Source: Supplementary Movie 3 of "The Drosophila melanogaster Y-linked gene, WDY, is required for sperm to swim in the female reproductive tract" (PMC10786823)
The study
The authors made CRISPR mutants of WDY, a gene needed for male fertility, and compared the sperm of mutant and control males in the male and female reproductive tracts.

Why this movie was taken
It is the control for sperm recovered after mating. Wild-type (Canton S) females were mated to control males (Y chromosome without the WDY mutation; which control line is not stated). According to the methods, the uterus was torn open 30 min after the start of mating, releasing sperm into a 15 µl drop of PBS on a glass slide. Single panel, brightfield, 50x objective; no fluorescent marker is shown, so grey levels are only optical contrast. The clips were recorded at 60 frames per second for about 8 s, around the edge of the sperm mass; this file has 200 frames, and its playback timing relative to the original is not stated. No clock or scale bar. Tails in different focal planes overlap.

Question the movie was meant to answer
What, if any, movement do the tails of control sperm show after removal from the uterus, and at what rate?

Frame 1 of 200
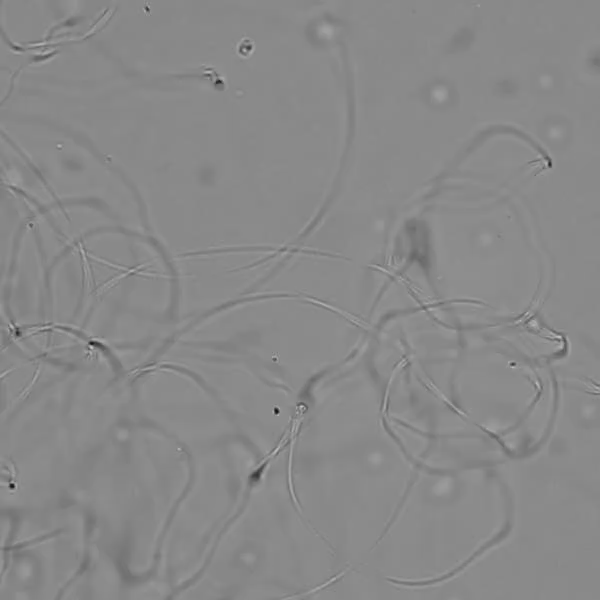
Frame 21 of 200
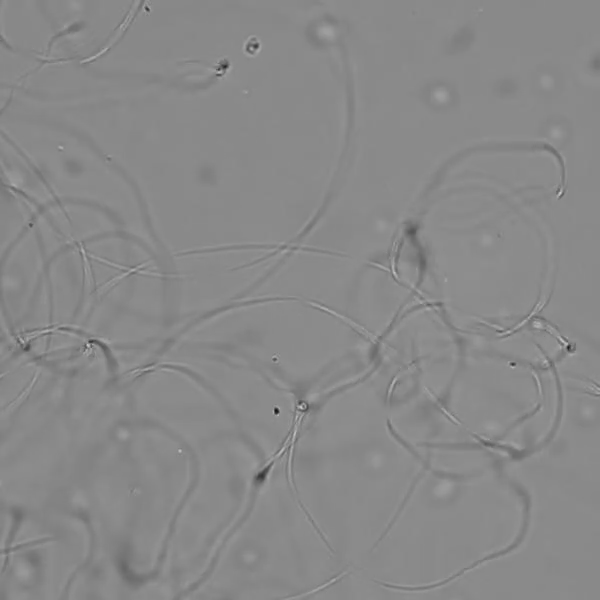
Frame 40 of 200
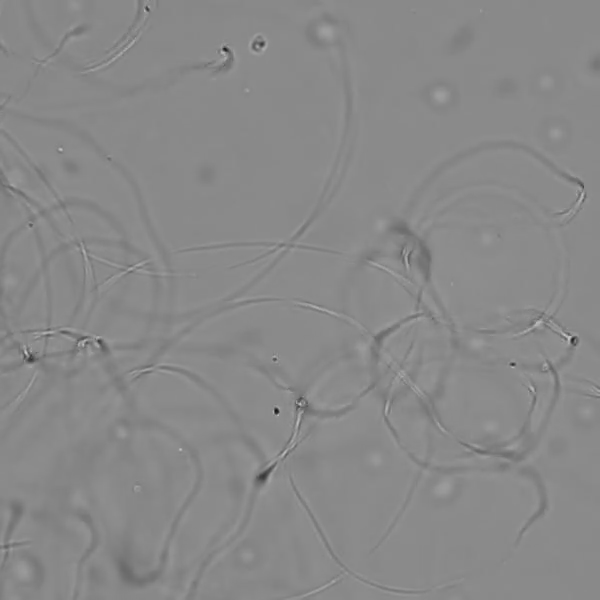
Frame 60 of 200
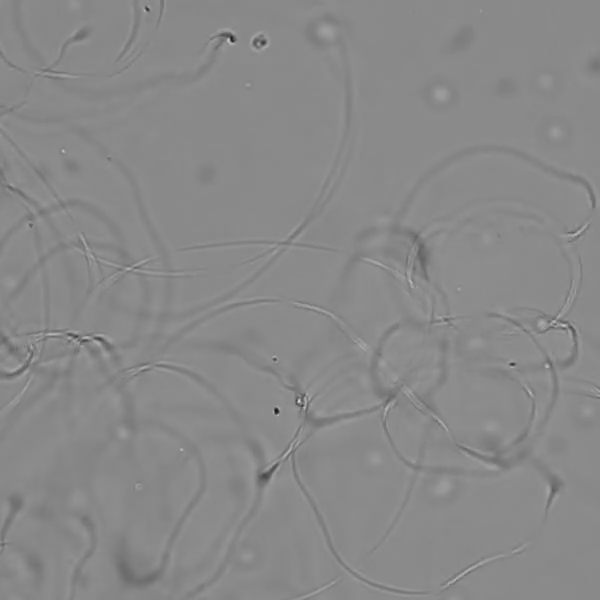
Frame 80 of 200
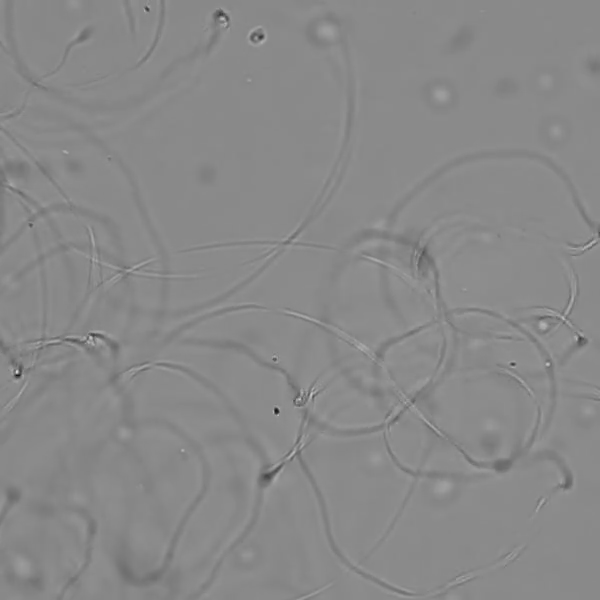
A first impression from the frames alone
Still-looking arcs may be sliding along their own contours. Seen: several long arcs keep their shape, while tail ends elsewhere move far. A smooth arc at the upper side, in the region the beating end left by about 100, expands outward over about 109-200 without obvious beating. Inference: a uniform filament sliding lengthwise leaves its outline unchanged in brightfield, so a still outline does not prove a still tail. The arcs could be passive lengths drawn through the tangle by active ends, a third option beside inactivity and entrapment. That would change how a motile fraction is scored.

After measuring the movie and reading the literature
Still-looking sperm tails: sliding is not shown
In this one clip, the sperm tail arc said to grow without beating is in fact beating fast (seen at 7 of 9 places along it), while 2 of 2 quiet arcs that could be tested show no clear marks moving along them, so sliding of a still-looking tail is neither shown nor ruled out.

What cannot be tested comes first. Whether a still-looking tail slides along its own outline needs marks on the tail, and this brightfield file has none that can be relied on. No quiet arc could be followed to a moving end. All counts below come from one clip and five arcs.

A fly sperm is a single very long tail, and a torn-out mass shows only stretches of each. Three of five arcs (B, C, E) are quiet: they move sideways by 0.2-0.35 px and share most of it, with no wave along them. They still drift by up to 11 px. The central arc D is not quiet; it carries waves.

The reader's key example does not hold. The upper-left arc does expand, from about 84 to 119 px in radius, but it beats: at 7 of 9 angles its spectrum peaks near 0.26 cycles per frame, and not at 60 degrees, with a weak peak at 70. Stills several frames apart cannot show this. Power ratio alone would be a poor argument, since quiet arc B reaches 46 times its own background; but quiet arcs peak at 0.11-0.20 instead, and move far less. The oscillation shrinks from 1.5 to 0.3 px toward the mass and its phase advances along the arc, less coherently near the mass. By eye, the 'beating end' is a bend whose paler limb is this arc. That the arc drives the wave itself is inference.

Do quiet arcs slide? Arc E is unusable, as its one moving mark was a crossing filament. B and C show essentially stationary texture at fast and slow speeds. Weak residual peaks exist, near 0.3 px per frame with correlation below 0.1; compression alone gives as much. Power is limited: half the blocks around B do not change between frames, and re-encoded marks were found in 8 of 8 cases at 2 grey levels, about 6 of 8 at 1, and at most 2 of 8 at 0.5. So strong marks moving are excluded, sliding is not. One beating tail gained contour, 217 to 302 px, but a travelling bend would look the same.

The source paper already says that masses contain tails beating at a range of frequencies and measures only the fastest one or two; Fig. 3 scores tract motility from heads. No motile fraction of tails is at stake. Tail-first travel of labelled sperm and bends after transfer to the uterus are known. What is left is a caution, not a behaviour. Low interest.

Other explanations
(1) Quiet arcs slide through their own outline (the reader's idea): ~20% for at least one arc. FOR: not excluded; a mark-free tail slides invisibly; the contour from a gate to the upper-right leading bend grew 217 -> 302 px over frames 2-141 in 9 of 9 successive measurements. AGAINST: that is 1 arc and it is visibly in the high-beat map, and a bend travelling along a fixed tail or a change of projection gives the same growth. Re-encoded injections: marks of 2 grey levels recovered in 8 of 8 arc/speed/compression cases, 1 level in about 6 of 8, 0.5 in at most 2 of 8 (B and C line contrast about 5-6). So only well-marked sliding is excluded.
(2) Entrapment or adhesion: ~35% as part of the quiet-arc explanation; needs free versus held controls, cannot be run.
(3) Focus and codec effects: contribute. Visible ends of C and E appear to move with focus; low-contrast blocks are copied. They do not explain F's frequency.
(4) E's mark at -0.55 px/frame: a defocused filament crossing E. It shows that the method finds a moving feature; E itself therefore gives no usable sliding test, leaving 2 arcs.

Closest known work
Nearest opened: PMC10786823 (source): same clip; a range of beating and beating without propulsion. Not in it: quiet lengths or sliding.
PMC3098850 Köttgen 2011 (opened by passages): labelled sperm travel tail first in vivo (all but 2 of 222), and uterine sperm beat faster in vitro. Same sperm, lengthwise travel; differs in being in vivo, labelled, not quiet arcs of a torn-out mass.
PMC5765343 sheepish 2017 (opened by passages): 300 frames/s, characteristic flagellar bend in sperm from the uterus but not the seminal vesicle; resembles the sharp bends here; the passages read contain no sliding test.
PMC3080424 Yang & Lu 2011: not in the open collection, unchecked, and could well describe these waves.
Other searches gave no paper on sliding of still-looking Drosophila sperm arcs.
Left as new: only the caution that a still outline in brightfield does not prove a still tail; no new behaviour.

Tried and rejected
E's -0.55 px/frame texture peak: a crossing filament. D's texture scan: not used, transverse wave leaks in. First F tracker lost the arc before frame ~110; replaced by radial kymographs. The 50 deg result of a check followed another line; redone in a check. Band-power ratio as sole evidence of beating: rejected, it is also up to 46x on a quiet arc. Shake correction from defocused vesicles: inconsistent correlation with C (0.58, 0.20, -0.03), so shared jitter may be field shake or coupling through the tangle. Contour growth as proof of sliding: rejected. Quiet-pixel fraction between genotypes: rejected as confounded.

